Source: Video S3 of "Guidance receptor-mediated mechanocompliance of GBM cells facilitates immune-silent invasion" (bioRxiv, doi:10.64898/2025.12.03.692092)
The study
The authors use CRISPR/Cas9 to delete PLXND1, PLXNB2 or both in patient-derived human glioblastoma stem cell (GSC) lines, and test what these receptors do in cell shape, membrane behaviour, migration through narrow spaces, growth in mouse brain and interaction with microglia.

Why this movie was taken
It is part of the description of living cells lacking both plexins. Line SD2 is cultured on laminin-coated dishes. Left panel: control (Ctrl; the study's CRISPR controls carry a guide RNA against GFP). Right panel: PB2/PD1 DKO (both PLXNB2 and PLXND1 deleted). Live dyes: NR12A (red, cell membrane), SPY-tubulin (green, tubulin/microtubules), MitoTracker (blue, mitochondria). The two panels are separate fields filmed with the same dyes. The printed clock runs from 00h00 to 05h01; the frame interval is not stated for this movie. Scale bar 10 µm.

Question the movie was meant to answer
How do the appearance and behaviour of the cell membrane over time compare between control and double-knockout cells?

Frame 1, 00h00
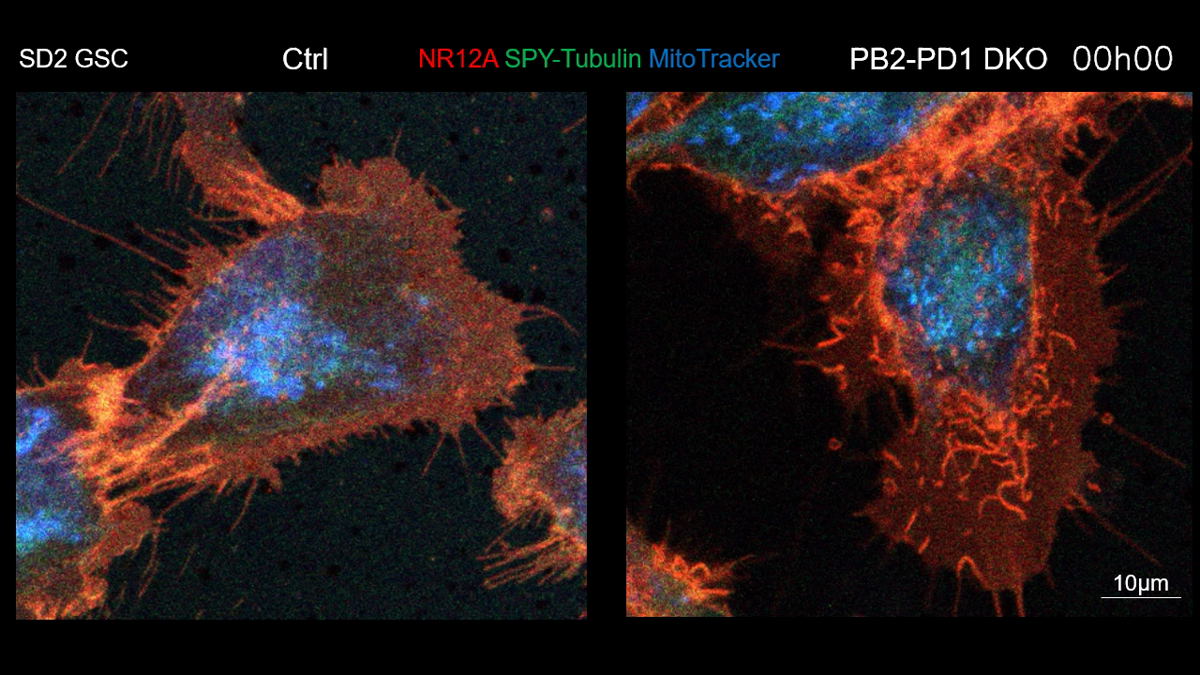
These are patient-derived glioblastoma stem cells gripping laminin, probably through integrins. Actin normally pushes out thin lamellae and filopodia, while cortical actomyosin and membrane-cortex attachment keep the surface taut; microtubules and mitochondria fill the thicker cell body. Plexins are semaphorin receptors whose cytoplasmic GAP domain inactivates Rap GTPases [PMC3787391], and in these stem cells losing Plexin-B2 alone raises cell-cell adhesion and tends to lower cortical myosin activity [PMC7846610]. Deleting both Plexin-D1 and Plexin-B2 therefore tests whether they help set how membrane is held, folded and recycled.

At the start, the control cell is broadly spread, its lamella evenly labelled by NR12A and fringed with short filopodia. Its mitochondria cluster centrally and extend partway toward the lamella, and straight membrane fibres run to and over its neighbours at contacts.

The double-knockout cell is also spread, with filopodia, so adhesion and protrusion persist. But its thin lamella carries many bright, curved, worm-like membrane structures, densest beside the cell body, where mitochondria and tubulin signal are confined behind a sharp border. A second mutant cell at the field's corner has similar curls at its edge. NR12A puncta within the body may be internalised membrane. The curved structures could be actin-driven ruffles seen from above, passive folds of slack membrane, bent microvilli or tubular invaginations; one still image cannot distinguish these, nor show whether they persist or turn over.

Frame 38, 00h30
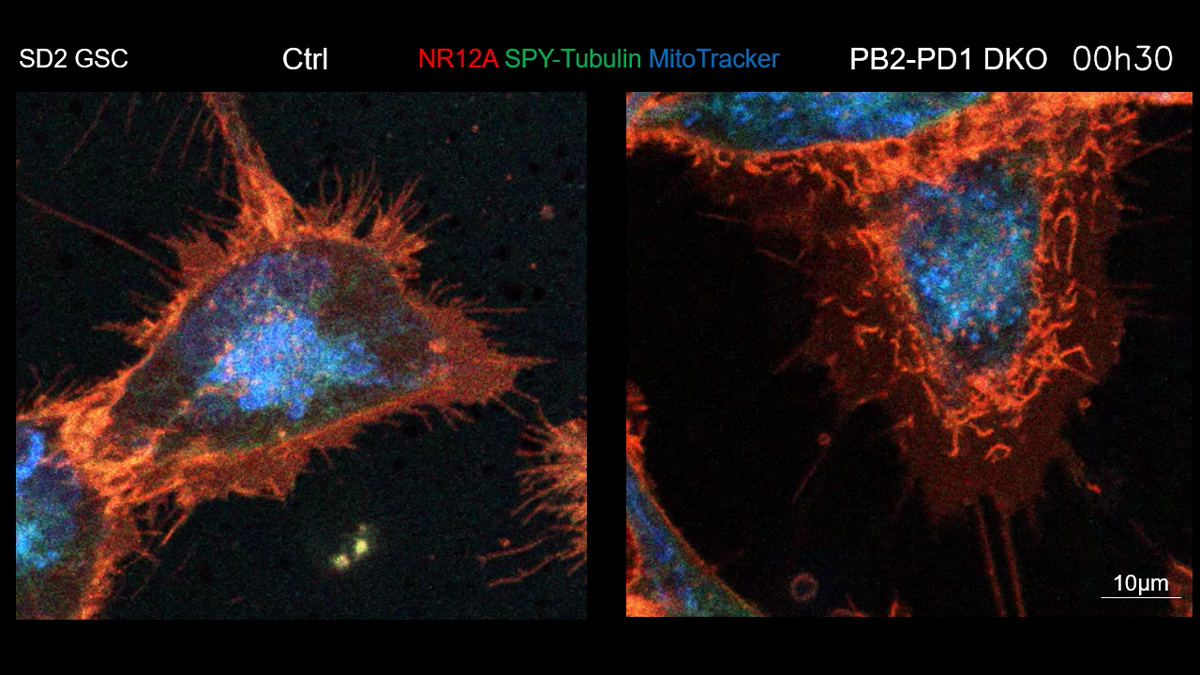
Both cells withdraw part of their edge, giving up comparable areas of lamella, yet only the double-knockout surface stays covered in folds. The control cell holds its broad lamella for about ten minutes, then withdraws one flank quickly. The margin becomes a concave, NR12A-rich arc with straight fibres still reaching outward, and the lamella narrows to a point. This fits actomyosin contraction between anchored sites, with the fibres probably retraction fibres held by residual laminin adhesions. The outermost mitochondria end up closer to the central cluster.

The double-knockout cell pulls back its lower lamella by about 8 µm, leaving two long fibres, while its opposite flank spreads as a thin sheet. Its curved structures change shape and position within minutes, yet the population persists and now forms a collar around the cell body, including an elongated loop. They are therefore dynamic, not fixed wrinkles, as expected of either active ruffles or mobile slack folds; inward actin flow may gather them. Even while retracting, the control forms no comparable collar.

In the field's corner the second mutant cell narrows. By 00h30 its curled edge has become a smooth, concave-sided process filled with tubulin signal and lengthwise mitochondria. It forms by thinning, perhaps between anchors, rather than by outgrowth, and resembles a tumour microtube.

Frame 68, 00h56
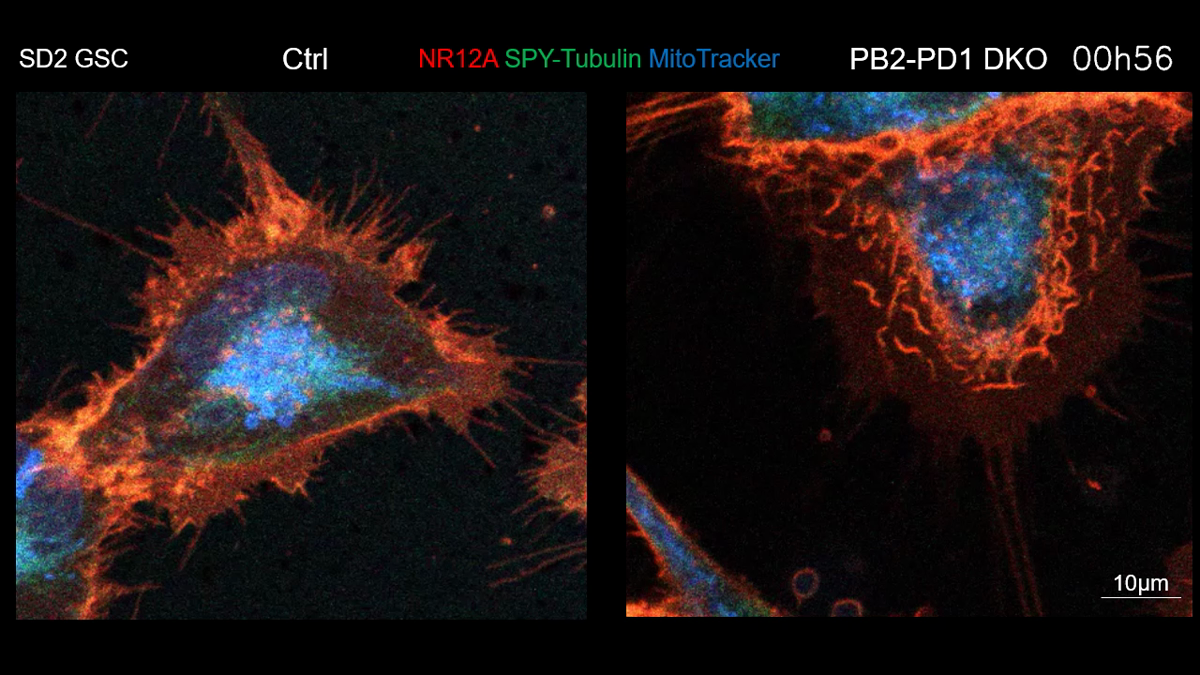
The double-knockout cell is drawing in, and its folds shift toward the body without visibly multiplying. Its lower lamella withdraws steadily into a rounded fan, leaving the paired fibres behind, while the cell body shortens and rounds. At about 00h35 the curved structures hug the body. By 00h51 to 00h56 longer ones, up to several micrometres, lie across the flank lamella as well, so inward gathering is not the whole story: structures probably also form or lengthen locally. Yet the total length of distinguishable folds on the lamella falls from about 200 to 135 µm while the lamella itself shrinks by roughly 15%. Shrinkage is therefore not clearly turning freed membrane into more folds, although those packed into the collar cannot be resolved. Individuals cannot be followed reliably between time points, so turnover remains inferred.

At the contact with its neighbour, the outer lamella peels back, leaving straight fibres, and the remaining membrane band opens into loops around small gaps. The mutant process in the corner keeps narrowing, its mitochondria still aligned along it.

The control cell largely keeps its shape. Its pointed lamella shrinks slightly, its filopodia keep rearranging, and a thin mitochondrial strand extends toward the tip beside tubulin signal, probably along microtubules. No worm-like population forms.

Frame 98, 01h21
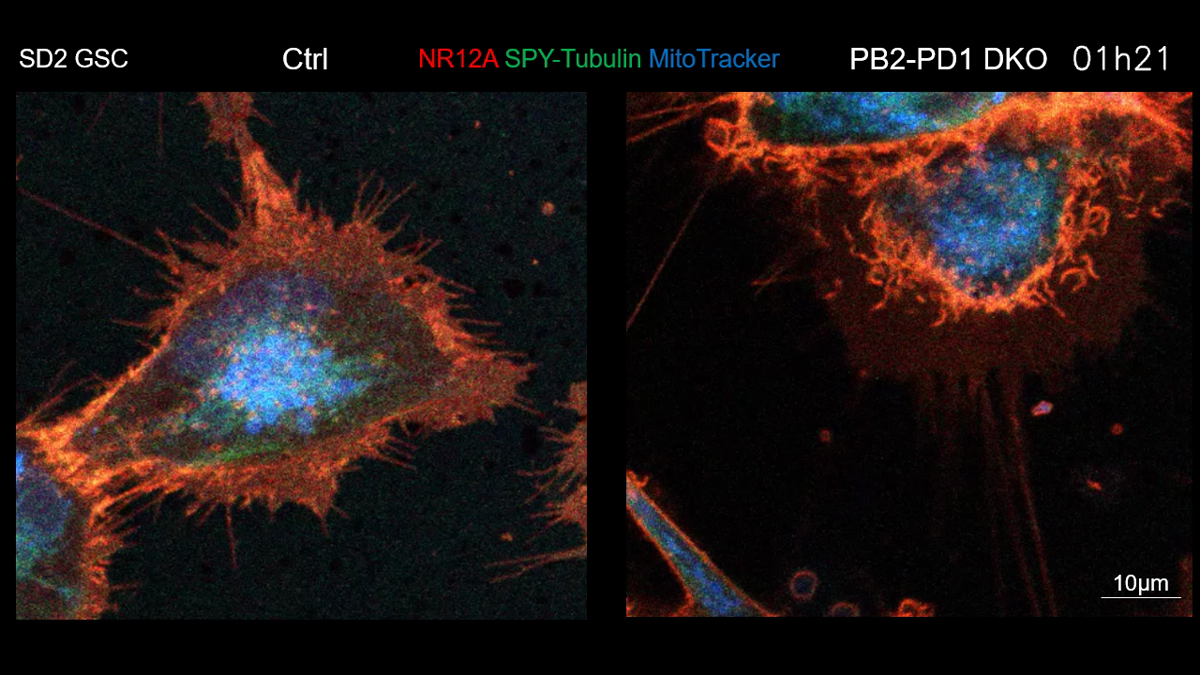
The double-knockout cell keeps contracting toward its neighbour, and its curved membrane now gathers around the cell body. The body shortens and rounds, and the lower lamella withdraws, leaving additional straight, probably laminin-anchored fibres. The collar's lower rim retreats farther than the edge, roughly 10 µm in 25 minutes against 5 to 7 µm, so a smooth apron widens between them. Long flank structures are still present at 01h06; by 01h21 shorter curls and loops crowd the body, while the flank keeps a similar density of them. This restores some support for inward gathering, through retrograde actin flow or coupling to the contracting body. In other cells, ruffles travel from the edge toward the cell body and fade there [PMC11507850], which would look much the same. Membrane does not simply pile up at the retracting edge. Shortening, fusion or uptake could also contribute; individual fates remain untraceable.

The control cell instead reshapes without changing its spread area appreciably. The flank it had withdrawn begins to refill with lamella and filopodia, and its lower margin bulges into a lobe, perhaps as Rac/Arp2/3-driven actin assembly resumes. The mitochondrial strand toward its tip has largely withdrawn, so that extension was transient. Its surface still forms no comparable collar.

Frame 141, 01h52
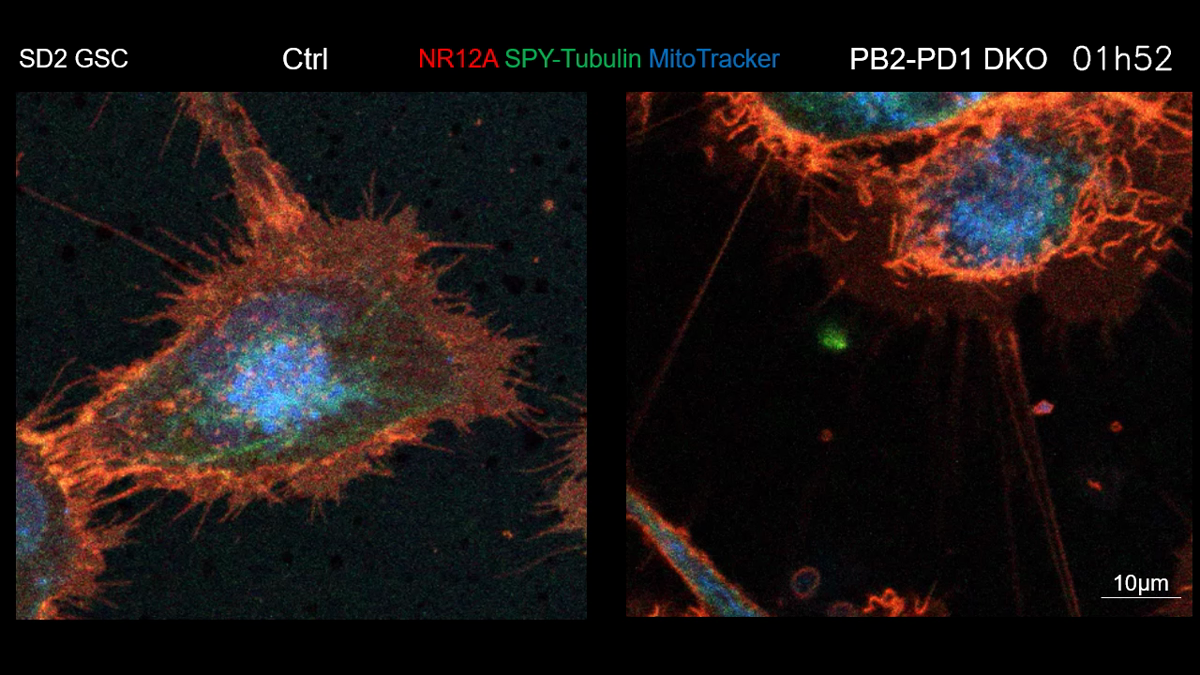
The double-knockout cell now loses lamella faster than its membrane collar moves inward. Its outer edge holds until about 01h37, then retracts in steps, roughly 7 µm by 01h52, while the collar moves only about 3 to 4 µm, so the smooth apron narrows. Over the same period the short curls on the flank give way to long, looping structures that spread away from the body. Their total length rises only slightly, but the flank beneath them is shrinking, so they become more crowded. This again favours local lengthening or fusion over inward gathering alone. Actin-driven ruffling could lengthen them, or loosely attached membrane could buckle as the cell shrinks; without an actin signal I cannot tell. Structures beside the body change within each five-minute step, so I still cannot trace individual fates.

At the contact with its neighbour, the membrane band parts into a wider gap, while straight fibres stay stretched across the substrate, suggesting their distal anchors still hold.

The control cell trims its lower lobe into an even, filopodia-rich fringe and stays spread. A neighbour's lamella comes close to its tip around 01h42, then withdraws. Even with this edge remodelling, no collar forms.

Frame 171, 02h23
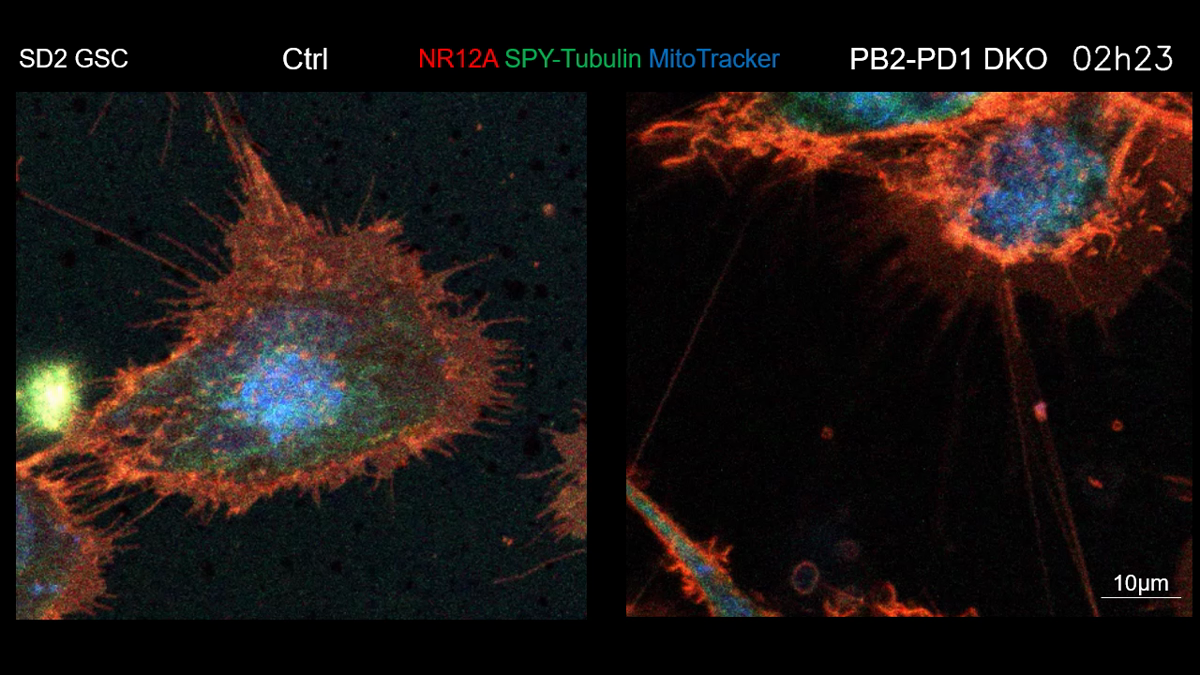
The double-knockout cell is thinning the array of long membrane structures on its flank while its neighbour spreads similar ones outward. At 01h57 long loops still cover the flank lamella. From 02h07 they become shorter and nearer the body, and by 02h23 roughly half of their total length is gone; but the flank has also shrunk by over a third, and scattered curls and a small ring remain on it. A compact collar surrounds a rounder body. Folds can therefore be lost within about half an hour, perhaps through inward flow, reabsorption or uptake; I cannot tell which. Meanwhile the lamella on the contact side withdraws into radial retraction fibres. Beside it, the neighbour's branched, curled membrane reaches out by about 7 µm between 01h52 and 02h02 and farther by 02h23, showing that the phenotype is not confined to one shrinking cell.

The control cell's pointed side rounds into a filopodia-rich margin, and its upper bridge thins to fibres as the adjoining lamella widens. Its contact with the lower neighbour opens into fibre-crossed gaps, and short membrane ridges cluster there. Control membrane can thus fold locally, probably under contact tension, without forming a collar. The brilliant object arriving alongside is probably drifting debris, not microtubules.

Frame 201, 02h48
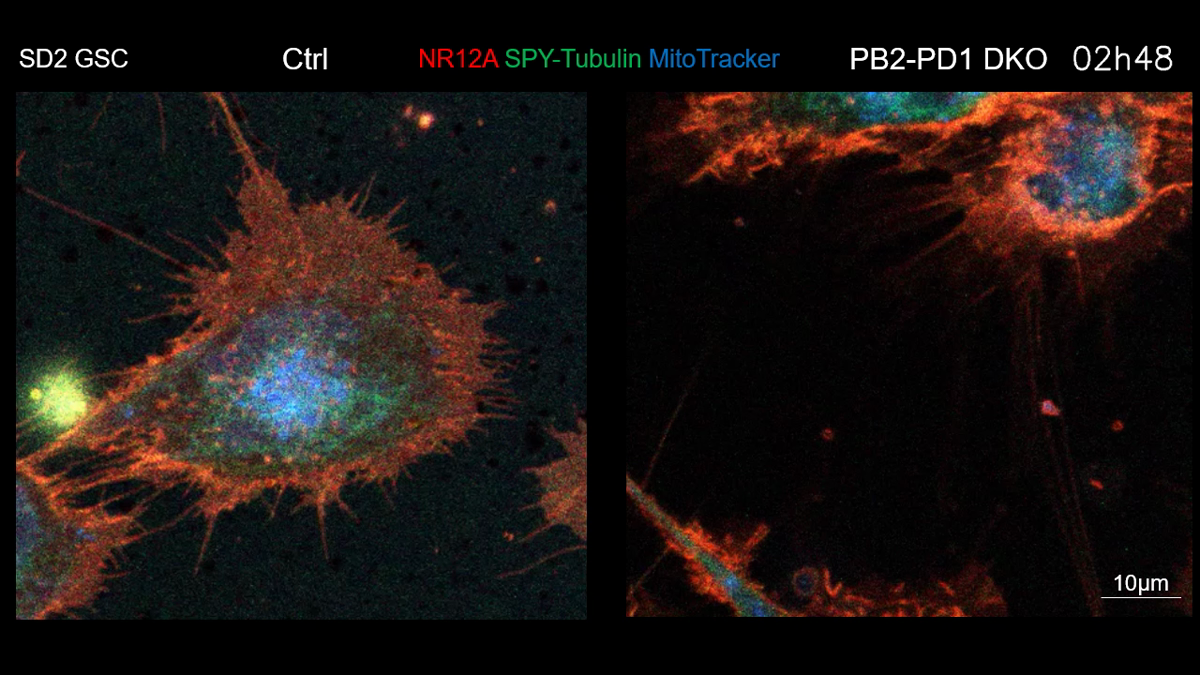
The double-knockout cell is pulling away from its former spread area, shifting its rounded body about 6 µm and thinning the lamella on its contact side into cables. A rounded gap opens there by 02h28, then lengthens into a slit between straight fibres as more gaps appear. This is probably contractile pull against remaining laminin adhesions, with membrane parting between anchors. A long fibre crossing the open substrate fades along most of its length, perhaps after its anchor let go.

The flank folds keep thinning. Curls are still scattered there at 02h28, but by 02h48 little more than one long strand remains and the collar has become a smooth, bright band; part of the flank has also moved out of view. The neighbour's branched membrane forms loops by 02h38, and its outer tip swings in and out by about 5 µm. A lower mutant cell spreads or moves into view, its visible lamella roughly doubling while worm-like structures lengthen on it, and others sprout along the tubulin-rich process. Several mutant cells thus share this behaviour without changing in step, and folds can accumulate on a growing lamella, which argues against shrinkage as their only source.

The control cell remains broadly spread; its filopodia rearrange and the ridges near its neighbour become less distinct, again without a collar.

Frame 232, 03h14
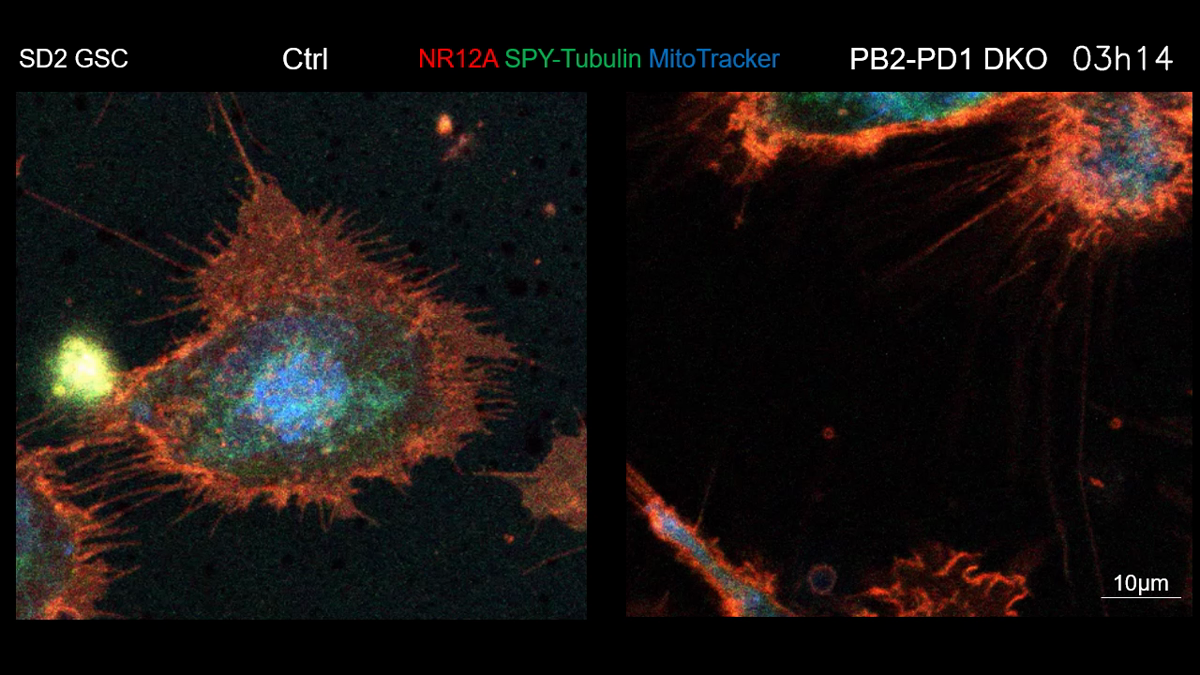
The double-knockout cell finishes withdrawing its contact-side lamella while folds come to cover its body. By 03h04 the sheet has become radial, straight fibres, probably still anchored to laminin. Short curls then spread from the collar across the body, and by 03h14 they overlie the mitochondria, whose signal is weaker. The upper surface may be ruffling or folding as the body rounds up, although a height change could also bring existing folds into focus and mitochondria out of it.

Its neighbour briefly extends looping membrane around 03h04, then draws it in, leaving a smoother margin. Meanwhile the lower mutant cell's edge spreads farther and fills with long, winding structures, so arrays grow and shrink out of step between cells. The tubulin-rich process begins to withdraw: its far end enters view at 03h09 as a mitochondria-filled swelling and by 03h14 has moved about 5 µm along the track, leaving parallel membrane fibres behind it. Mitochondria thus travel with the retracting end.

The control cell shortens its tail, opening a wider gap to its neighbour that parallel fibres still bridge. Small NR12A loops and puncta gather in the tail, perhaps ruffles or internalised membrane, but remain local, while the lamella stays broad and filopodia-rich.

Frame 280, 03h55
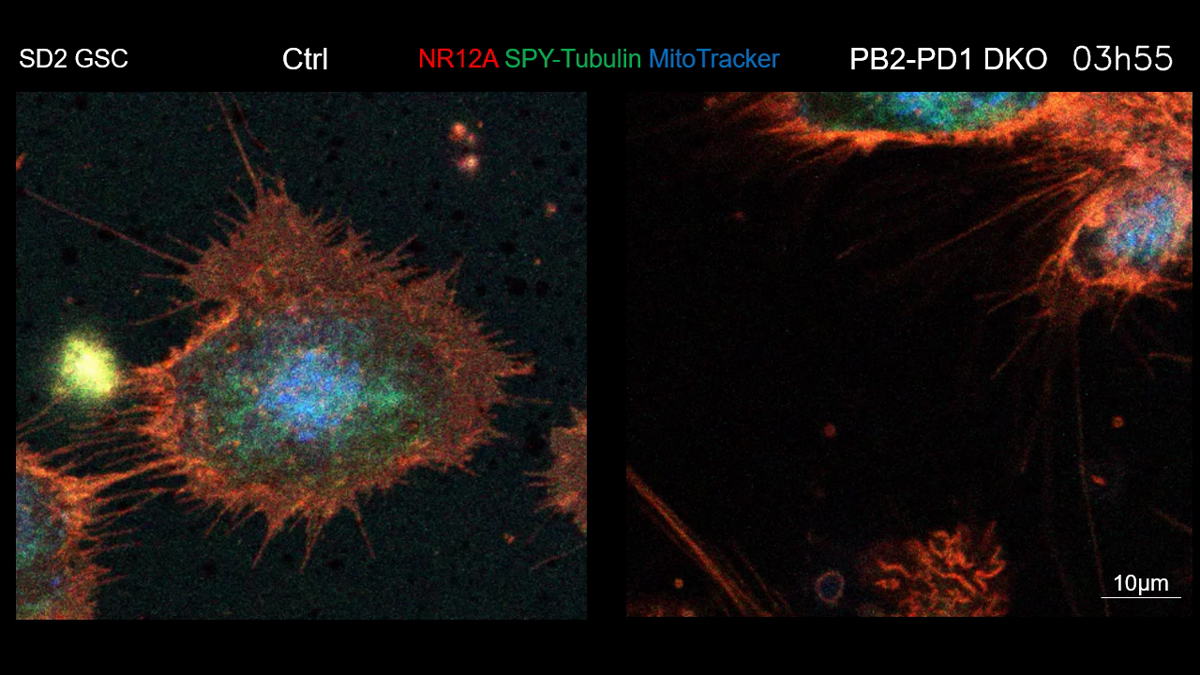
The double-knockout cell keeps rounding while enclosing a membrane-bounded pocket beside its mitochondria. Curls clear from much of its body and MitoTracker signal strengthens. A small NR12A loop at its lower flank, visible at 03h34, widens by 03h55 into a dark space several micrometres across, excluding tubulin and mitochondria. Folded membrane may be forming a large macropinosome-like vacuole, but an extracellular gap under a membrane arch would look similar; closure and uptake are not shown. Fresh filopodia and a small lamella emerge below, so protrusion continues during contraction.

The mutant process keeps retracting at about 0.9 µm per minute, carrying its tubulin and mitochondria out of view by about 03h44. Several parallel membrane fibres remain along its track, probably retraction fibres still held by laminin. Short folds appear briefly along its sides as it passes. The lower cell's winding array shifts constantly but neither spreads nor shrinks much overall.

The control cell blunts its tail, loses most of the small loops there and fills its opposite margin with lamella and filopodia. It folds membrane locally and transiently, without building a collar.

